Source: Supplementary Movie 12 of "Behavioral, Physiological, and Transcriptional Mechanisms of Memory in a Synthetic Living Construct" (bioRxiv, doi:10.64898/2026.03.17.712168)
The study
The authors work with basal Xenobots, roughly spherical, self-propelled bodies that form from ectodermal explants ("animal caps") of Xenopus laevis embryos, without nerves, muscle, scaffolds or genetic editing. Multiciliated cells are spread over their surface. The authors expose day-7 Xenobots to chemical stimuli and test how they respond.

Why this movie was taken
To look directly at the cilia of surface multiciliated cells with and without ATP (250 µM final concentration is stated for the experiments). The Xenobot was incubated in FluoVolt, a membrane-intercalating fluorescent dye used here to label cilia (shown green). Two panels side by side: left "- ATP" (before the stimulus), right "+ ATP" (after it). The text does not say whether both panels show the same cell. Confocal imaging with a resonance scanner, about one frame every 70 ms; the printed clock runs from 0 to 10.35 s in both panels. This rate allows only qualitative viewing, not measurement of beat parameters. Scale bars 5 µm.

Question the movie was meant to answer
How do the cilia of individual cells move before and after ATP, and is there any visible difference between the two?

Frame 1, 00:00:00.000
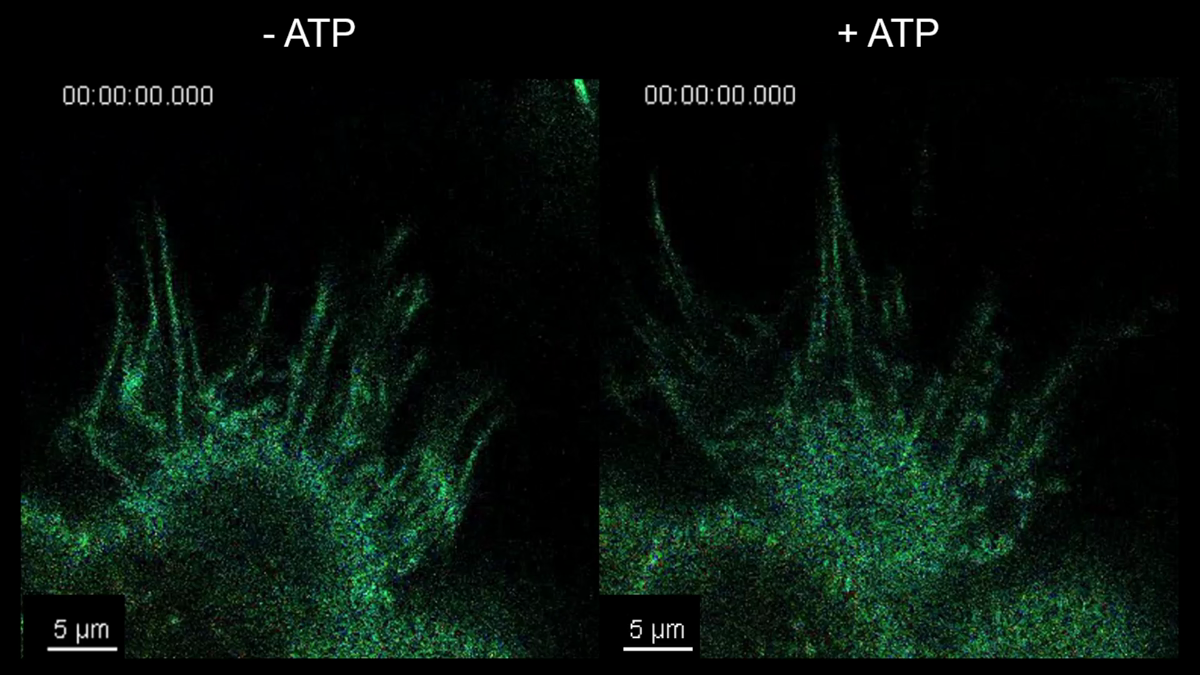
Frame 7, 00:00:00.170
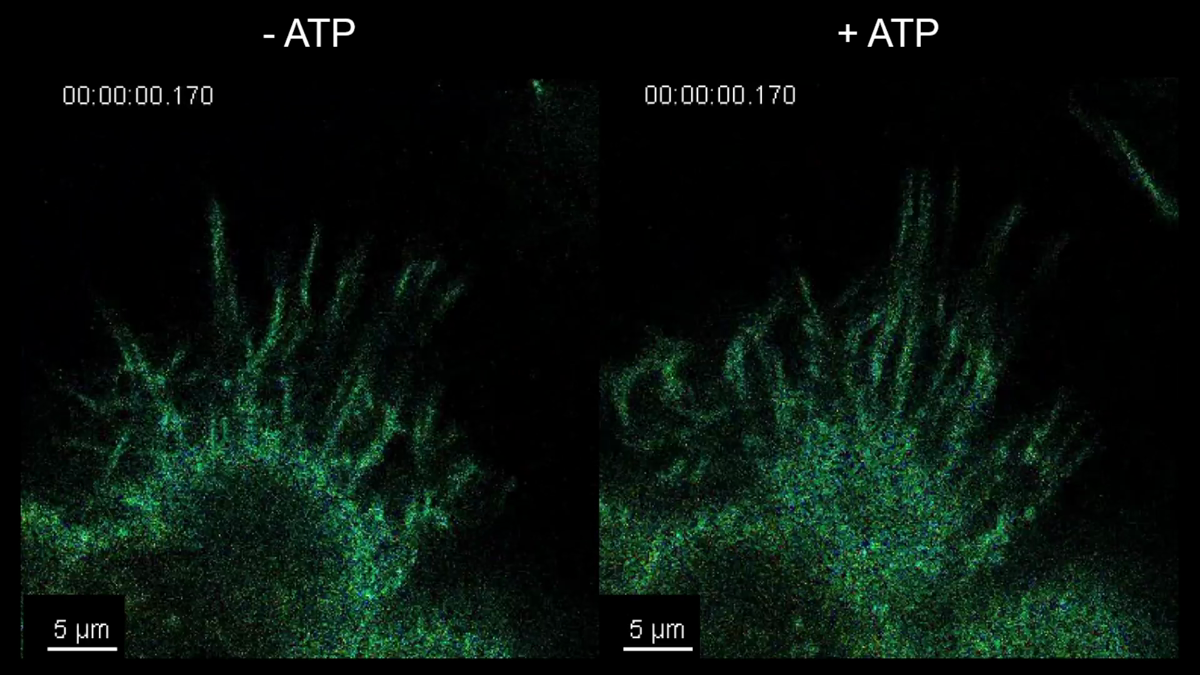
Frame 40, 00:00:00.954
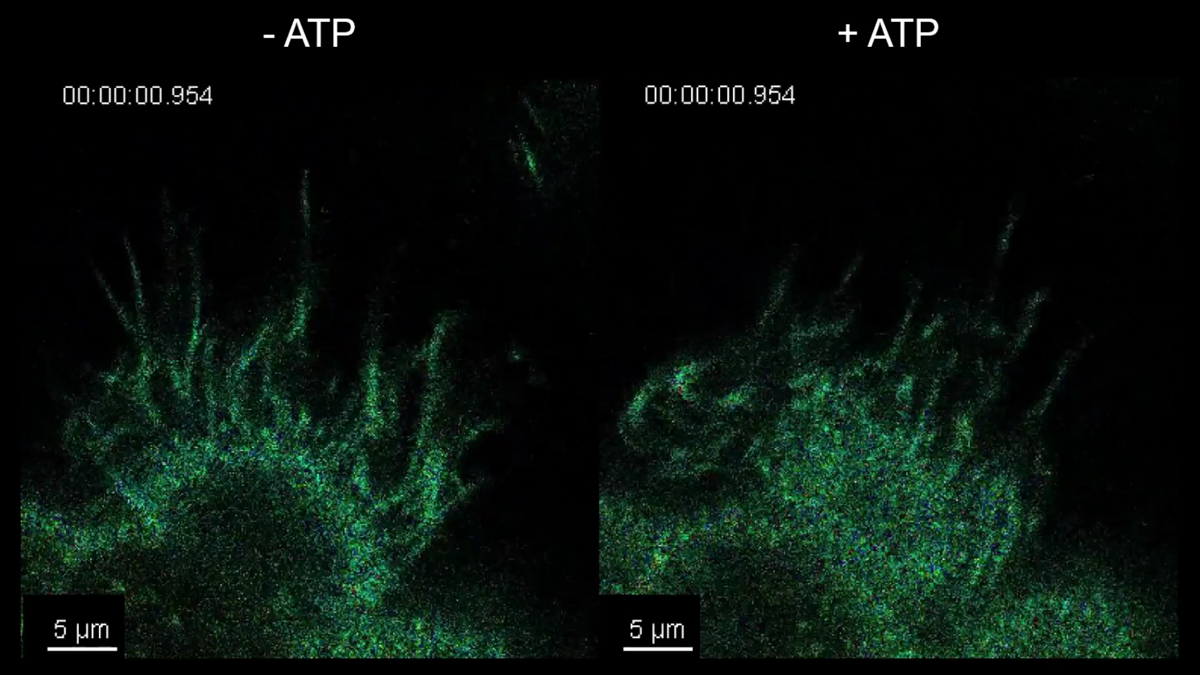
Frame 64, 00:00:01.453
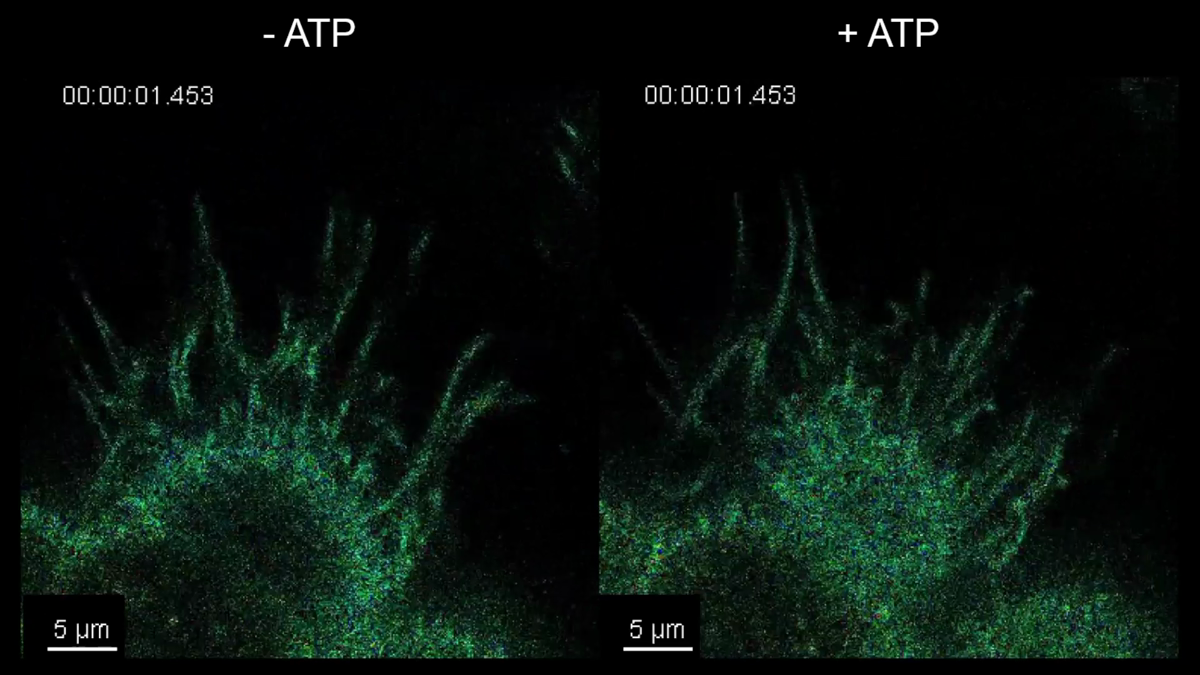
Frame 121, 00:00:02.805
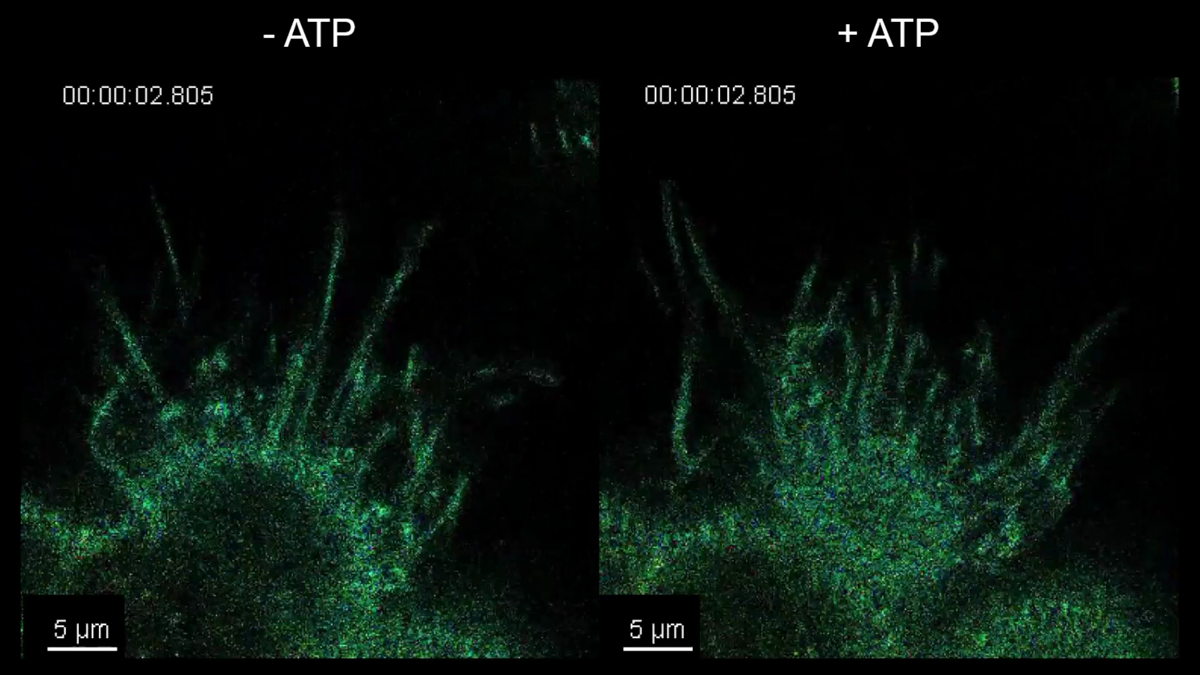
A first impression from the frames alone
The same flank runs at different apparent tempos before and after ATP, which suggests a changed true beat rate of unknown sign. Seen: the + ATP left flank alternates between looped and raised about every 0.3 s. Without ATP the flank holds one shape for up to about half a second and returns irregularly, roughly every 2 s. Both panels use the same printed clock step, about 71 ms (near 14 frames/s). Inference: if both panels were sampled alike, the apparent tempos (about 3.3 Hz and 0.5 Hz) are aliases of different true rates. If both lie next to the frame rate, - ATP would be near 13.5-14.5 Hz and + ATP either near 17 Hz (faster) or near 11 Hz (slower); other alias zones are possible. This matters because extracellular ATP usually speeds cilia in other epithelia, whereas the authors report that it nearly abolishes Xenobot motion. A slower beat would fit the second result and a faster one the first. The sign may be recoverable: an asymmetric stroke slower than the frame rate plays backwards, and a faster one plays forwards.

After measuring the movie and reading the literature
Same cilia replay at different tempos after ATP
In one cell, filmed once before and once after ATP, the cilia repeat at clearly different apparent rates; their stroke order suggests both clips play forwards, so a modestly faster true beat is the simplest reading, but the camera was too slow to fix the true rate and nothing yet ties the change to ATP.

What cannot be tested here comes first: there is one cell, one clip before and one after ATP, no vehicle and no high-speed imaging. My attempt to fix the alias zone from scan delay was inconsistent between the two flanks.

The first reader saw left-flank cilia run at two tempos. That is in the pixels. Each panel holds 149 usable images about 71 ms apart, changing together, with no duplicates. The left flank repeats at 0.57 Hz before ATP and 3.2 Hz after, well above shuffled controls, with no overlap between windows. The right flank goes from about 1.05 to 1.97 Hz, less cleanly: its windowed peaks overlap. The top has no single tempo.

These rates are too slow to be the beat: Xenopus epidermal cilia beat near 22 Hz, so the movie is very probably a stroboscope. The reader left the sign open. The stroke's shape points one way. In both panels straight cilia sweep left to right, then a bend opens at the left near the base with the tip trailing, then moves outward until the cilium straightens. That reads as a power stroke and a normal recovery, played forwards. The two panels match better in the same than in the reversed order in 9 of 9 window pairs on the right flank and 6 of 9 on the left; the left result only borders its shuffled maximum. A shared vertical shift suggests the same cell, though the paper does not say so.

If both clips lie in the first zone above the frame rate, the left flank went from about 14.6 to 17.2 Hz and the right from about 15.1 to 16.0 Hz: faster. That is inference; a fall between zones is not excluded.

Attribution to ATP is weak. The focus changed and the cell moved about 2 um. In Movie 11, one untreated cell shows 5.5 Hz on one side and, barely above its null, 2.3 Hz on the other; regional tempos also differ between - and + Extract.

The paper reports no overt change, shows three stills per condition and says subtle changes cannot be resolved. Faster beating with ATP is known in airway cilia, and a 20% rise is known for Wnt in Xenopus epidermis. What remains is narrow: this clip, the one shown for ATP, does not by itself support unchanged beating, and hints at faster beating while flow and rotation fall (Figures 3H and 1J). High-speed imaging of the same cells before and after ATP or vehicle would decide it.

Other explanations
1. Drift, handling, temperature or laser exposure between recordings (about 40%). For: no vehicle; the cell shifted about 2 um and the focus changed; tempo differs across one untreated cell (5.5 vs about 2.3 Hz) and between - and + Extract. Against: the left-flank tempo is stable within each clip.
2. Slower true beat through different alias zones, e.g. 28.6 to 17.2 or 14.6 to 3.2 Hz (about 20%). For: the zone is not measured; published Xenopus epidermal rate is about 22 Hz, between zones one and two; the right-flank phase drifted about +85 degrees with image height, which could mean a zone change. Against: no steady drift on the left flank; similar stroke shapes; needs a 40-80% drop.
3. Different focal plane samples other cilia of the cell (about 20%). For: body filled in + ATP, ring-like in - ATP. Against: both flanks register at the same vertical shift.
4. Frame intervals unequal behind the overlay (5-10%): the same printed times recur in Movies 4 and 11; Methods give both 70 ms and about 17 fps.
5. Noise, duplicated or spliced frames: excluded.
Rivals 1 and 3 can coexist with a real rate difference.

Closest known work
Nearest opened: PMC9988884, X. tropicalis epidermal multiciliated cells; WNT3A raises beat rate about 20%; it also names ATP among the best-established accelerators in human airway. Same cell type and size of change; different stimulus, high-speed imaging.
PMC5532211 (opened): mouse nasal epithelium; extracellular ATP raises calcium and beat rate. Same direction; different tissue.
PMC8233316 (opened): Xenopus epidermal beat about 22 Hz at 800 fps; no ATP.
PMC9940908 (search listing only): zebrafish ciliary synchrony; not opened, so no test.
The source cites ATP potentiation of cilia as ref. 105. Five topic searches found no paper on ATP and beat rate in Xenopus epidermis or Xenobots; coverage is open-access only. Left as new: only the tempo difference in this one Xenobot cell.

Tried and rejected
Scan-line delay to find the alias zone: right flank drifted, left did not; confounded by the metachronal wave. Left-flank order match: weaker than first stated, 6 of 9 window pairs and just under the shuffled maximum; other-band nulls reached 0.50 against 0.60. Right-flank 0.75 null: that band (2.2 Hz) overlaps the real 1.97 Hz peak. Right-flank travelling pattern: mixed signs, no use. Stroke direction in Movies 4 and 11: not assigned. A middle-region tempo in Movie 11 - Extract: dropped, below its null (1.8 vs 2.2).

